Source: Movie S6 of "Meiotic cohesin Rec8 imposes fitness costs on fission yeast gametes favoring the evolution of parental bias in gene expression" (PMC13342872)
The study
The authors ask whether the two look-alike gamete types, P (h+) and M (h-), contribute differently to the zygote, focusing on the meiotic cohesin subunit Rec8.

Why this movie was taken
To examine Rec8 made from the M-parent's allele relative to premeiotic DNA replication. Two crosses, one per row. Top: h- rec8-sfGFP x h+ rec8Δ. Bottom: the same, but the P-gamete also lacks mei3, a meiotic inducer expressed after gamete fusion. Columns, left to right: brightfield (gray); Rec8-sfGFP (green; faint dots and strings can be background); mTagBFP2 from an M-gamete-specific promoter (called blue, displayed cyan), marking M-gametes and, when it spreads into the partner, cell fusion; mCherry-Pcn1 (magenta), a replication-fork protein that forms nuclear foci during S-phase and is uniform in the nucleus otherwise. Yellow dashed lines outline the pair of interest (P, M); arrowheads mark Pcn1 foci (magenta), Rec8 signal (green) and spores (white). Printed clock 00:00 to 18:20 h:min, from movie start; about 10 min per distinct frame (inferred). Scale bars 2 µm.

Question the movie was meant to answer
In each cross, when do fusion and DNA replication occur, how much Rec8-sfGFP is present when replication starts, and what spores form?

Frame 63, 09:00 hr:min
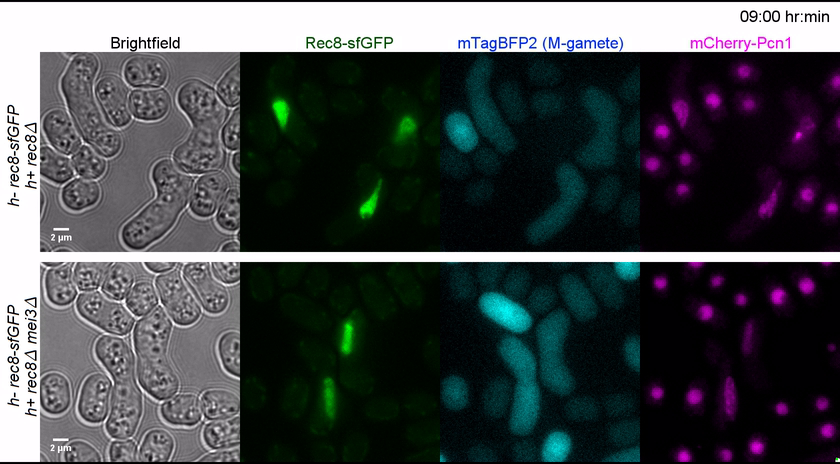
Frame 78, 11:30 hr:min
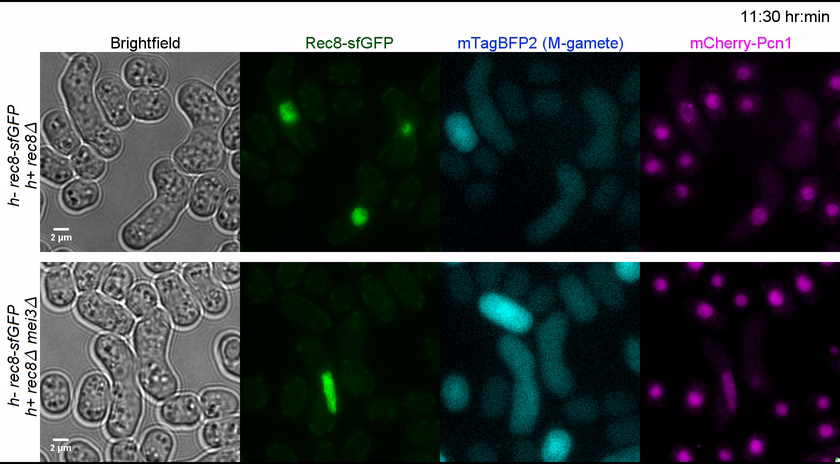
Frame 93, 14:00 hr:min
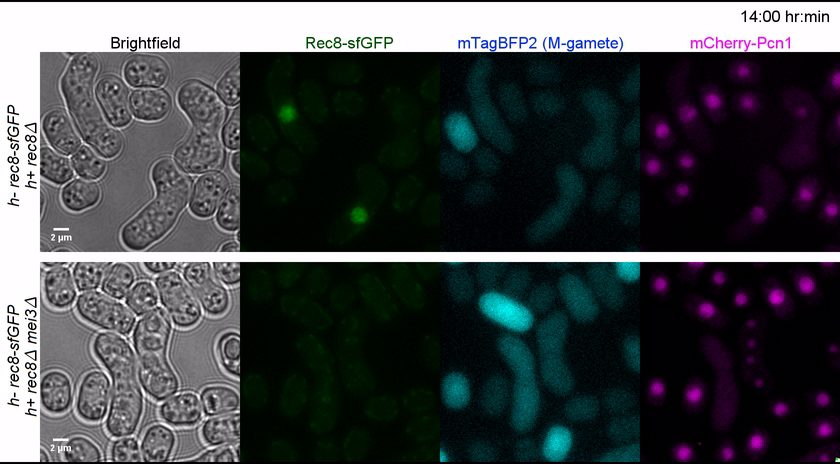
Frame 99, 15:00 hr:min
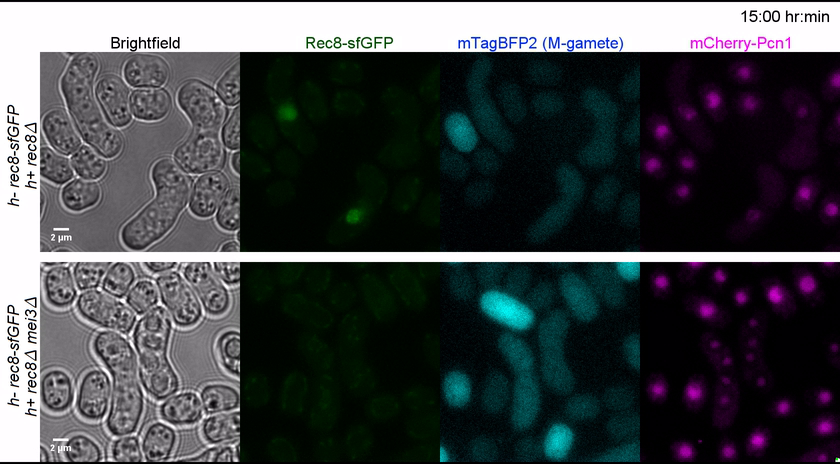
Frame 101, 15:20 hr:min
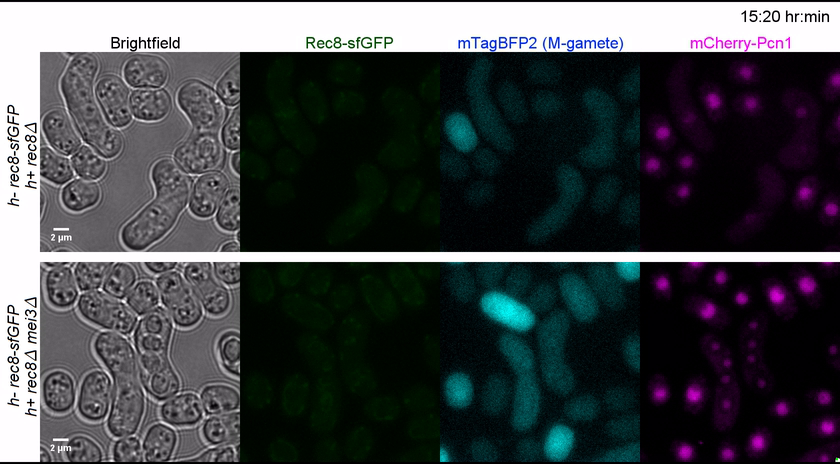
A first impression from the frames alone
Zygotes that replicated with little Rec8 stall for hours as one round nucleus before the first division. Seen: sweeping ends but the nuclei stay round and undivided for about 2.5 to 5 h, against less than 1 h in both lower zygotes. Rec8 is still present. Inference: the upper zygotes sense a defect left from S-phase, such as unrepaired recombination breaks or poorly cohered sisters, or have trouble with spindle attachment. Known: in other work unrepaired breaks prolong the post-horsetail stage through Rad3 and Chk1. The movie cannot tell which applies.

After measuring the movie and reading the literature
Low-Rec8 yeast zygotes pause before dividing nuclei
In two movies, all five scored fission yeast zygotes carrying only the M-parent's fluorescently tagged Rec8 kept one round nucleus for about two and a half to five hours after chromosome sweeping ended, while seven tagged zygotes from other crosses took about two hours or less and two zygotes of the same parentage with untagged Rec8 did not pause.

After mating, a fission yeast zygote replicates its DNA, sweeps its nucleus back and forth (the horsetail stage), rounds up and divides. In the upper cross the only Rec8 is the M-parent's late tagged product. There sweeping ends but division does not follow: 3 of 3 zygotes keep one round nucleus for about 3.5, 5 and 2.5 h. In the lower cross, where deleting the P-parent's mei3 postpones replication, 2 of 2 nuclei are compact for about 80 and 40-60 min, then split. The observation holds, with the lower limit loosened.

It repeats in the one other opened movie with this tagged cross. In Movie S5, 2 of 2 such zygotes stay round about 2.5-3.3 h, while three with both alleles take about 20-40 min and two with only the P-allele about 60-110 min. So 5 of 5 stall and 7 of 7 tagged comparators do not. These are two author-chosen fields, and start times carry some judgement.

The most important test went against the simple reading. Untagged zygotes of the same parentage in Movie S3, 2 of 2, are compact for about 50 min before chromatin separates. Fig. 2H shows one at meiosis I 300 min after fusion, against 270 for wild type; the tagged focal zygote takes about 640 min to lose Rec8. Zygotes with no Rec8 also proceed. Low Rec8 alone is therefore a poor explanation.

'Before the first division' is also unproven. Rec8 fades through the pause, then vanishes, and no clean two-nucleus stage was seen in the three upper zygotes; small masses or fragments and few spores remain. Two zygotes lose Rec8 in the same frame, when the whole image also changes slightly, so a shared disturbance may have ended those stalls.

My best account, about even odds, is an interaction: too little Rec8 at replication in a background sensitised by the Rec8 tag, Pcn1 tag or illumination. Seen are the durations and their association with the cross. Untested are the interaction, any checkpoint, and the stage at which the nucleus waits. Recombination mutants are known to double this stage through Rad3 and Chk1; a spindle block is an equal rival, and no break or spindle marker is present.

The figures for this experiment plot S-phase onset, Rec8 at S-phase and spore outcome, not the length of this stage, and my searches found no report for low Rec8. The deciding test is tagged and untagged M-only crosses, with and without mCherry-Pcn1, with a spindle marker and rad3, chk1, rec12 or mad2 removed.

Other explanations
1. Low Rec8 at S-phase by itself triggers a stall (the reader's reading), about 15%. For: follows Rec8 timing and amount in 12 of 12 tagged zygotes. Against: 2 of 2 untagged M-only zygotes do not stall, Fig. 2H; zygotes from two rec8-null parents still segregate chromatin, and Fig. S4B shows one rec8-null zygote already at horsetail by 190 and dividing by 250 min.
2. Light damage, drying or sick cells in these fields, about 15%. For: no clean division, few spores, simultaneous Rec8 loss in two zygotes at frame 100. Against: seen in two separate movies, and zygotes of other rows divide promptly.
3. Author selection or field effects making 5 of 5 unrepresentative, about 20%. For: only two fields; the paper counts aberrant sporulation in only a minority of untagged M-only asci (Fig. 2B, G).
Mechanisms, if the delay is real (none tested): (a) unrepaired recombination breaks via Rad3-Chk1, about 35%: rdh54 and meu13 mutants roughly double this stage, Rad3/Chk1-dependent and Mad2-independent, and bright Pcn1 patches persist late in some stalled nuclei; against, the pause here is longer and no clean division follows. (b) Spindle or attachment block, or failed anaphase with slippage, about 35%: no clean separation, few spores; against, no spindle marker. (c) other, about 30%.

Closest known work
PMC5674143 (opened, passages only) is nearest: S. pombe rdh54 and meu13 recombination mutants have a roughly doubled post-horsetail stage, needing Rad3-Chk1 and not Mad2. Same: settled round nucleus held before meiosis I. Left as new: association with late, M-parent-only tagged Rec8, relief when S-phase is delayed, several-hour length, and no visible clean division afterwards.
PMC13342872 (source, opened): same cross; spore and segregation defects, no stall found.
Abstract only: PMC3846778 (recombination defects in S. pombe activate a checkpoint linked to spore release); PMC10109492 (prolonged spindle-checkpoint arrest and slippage in yeast meiosis); PMC4830870 (Rec8 loss alters prophase chromosome length).

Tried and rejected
Repeated or spliced frames: rejected, frames are distinct through the stall. Focus drift: unlikely, round masses are sharp and stationary. Tag or light alone explaining the row difference: unlikely, both-allele and P-only tagged rows divide promptly. mei3 deletion itself shortening the stage: not needed, mei3+ rows of S5 are also short. Tests that failed or fell short: Movie S3 tracks were noisy and lost the nuclei after division, so used with the images; Movie S8 mCherry too dim to time rounding; clock crops missed the clock, so times use the supplied list and clocks; a multi-movie script crashed on memory.

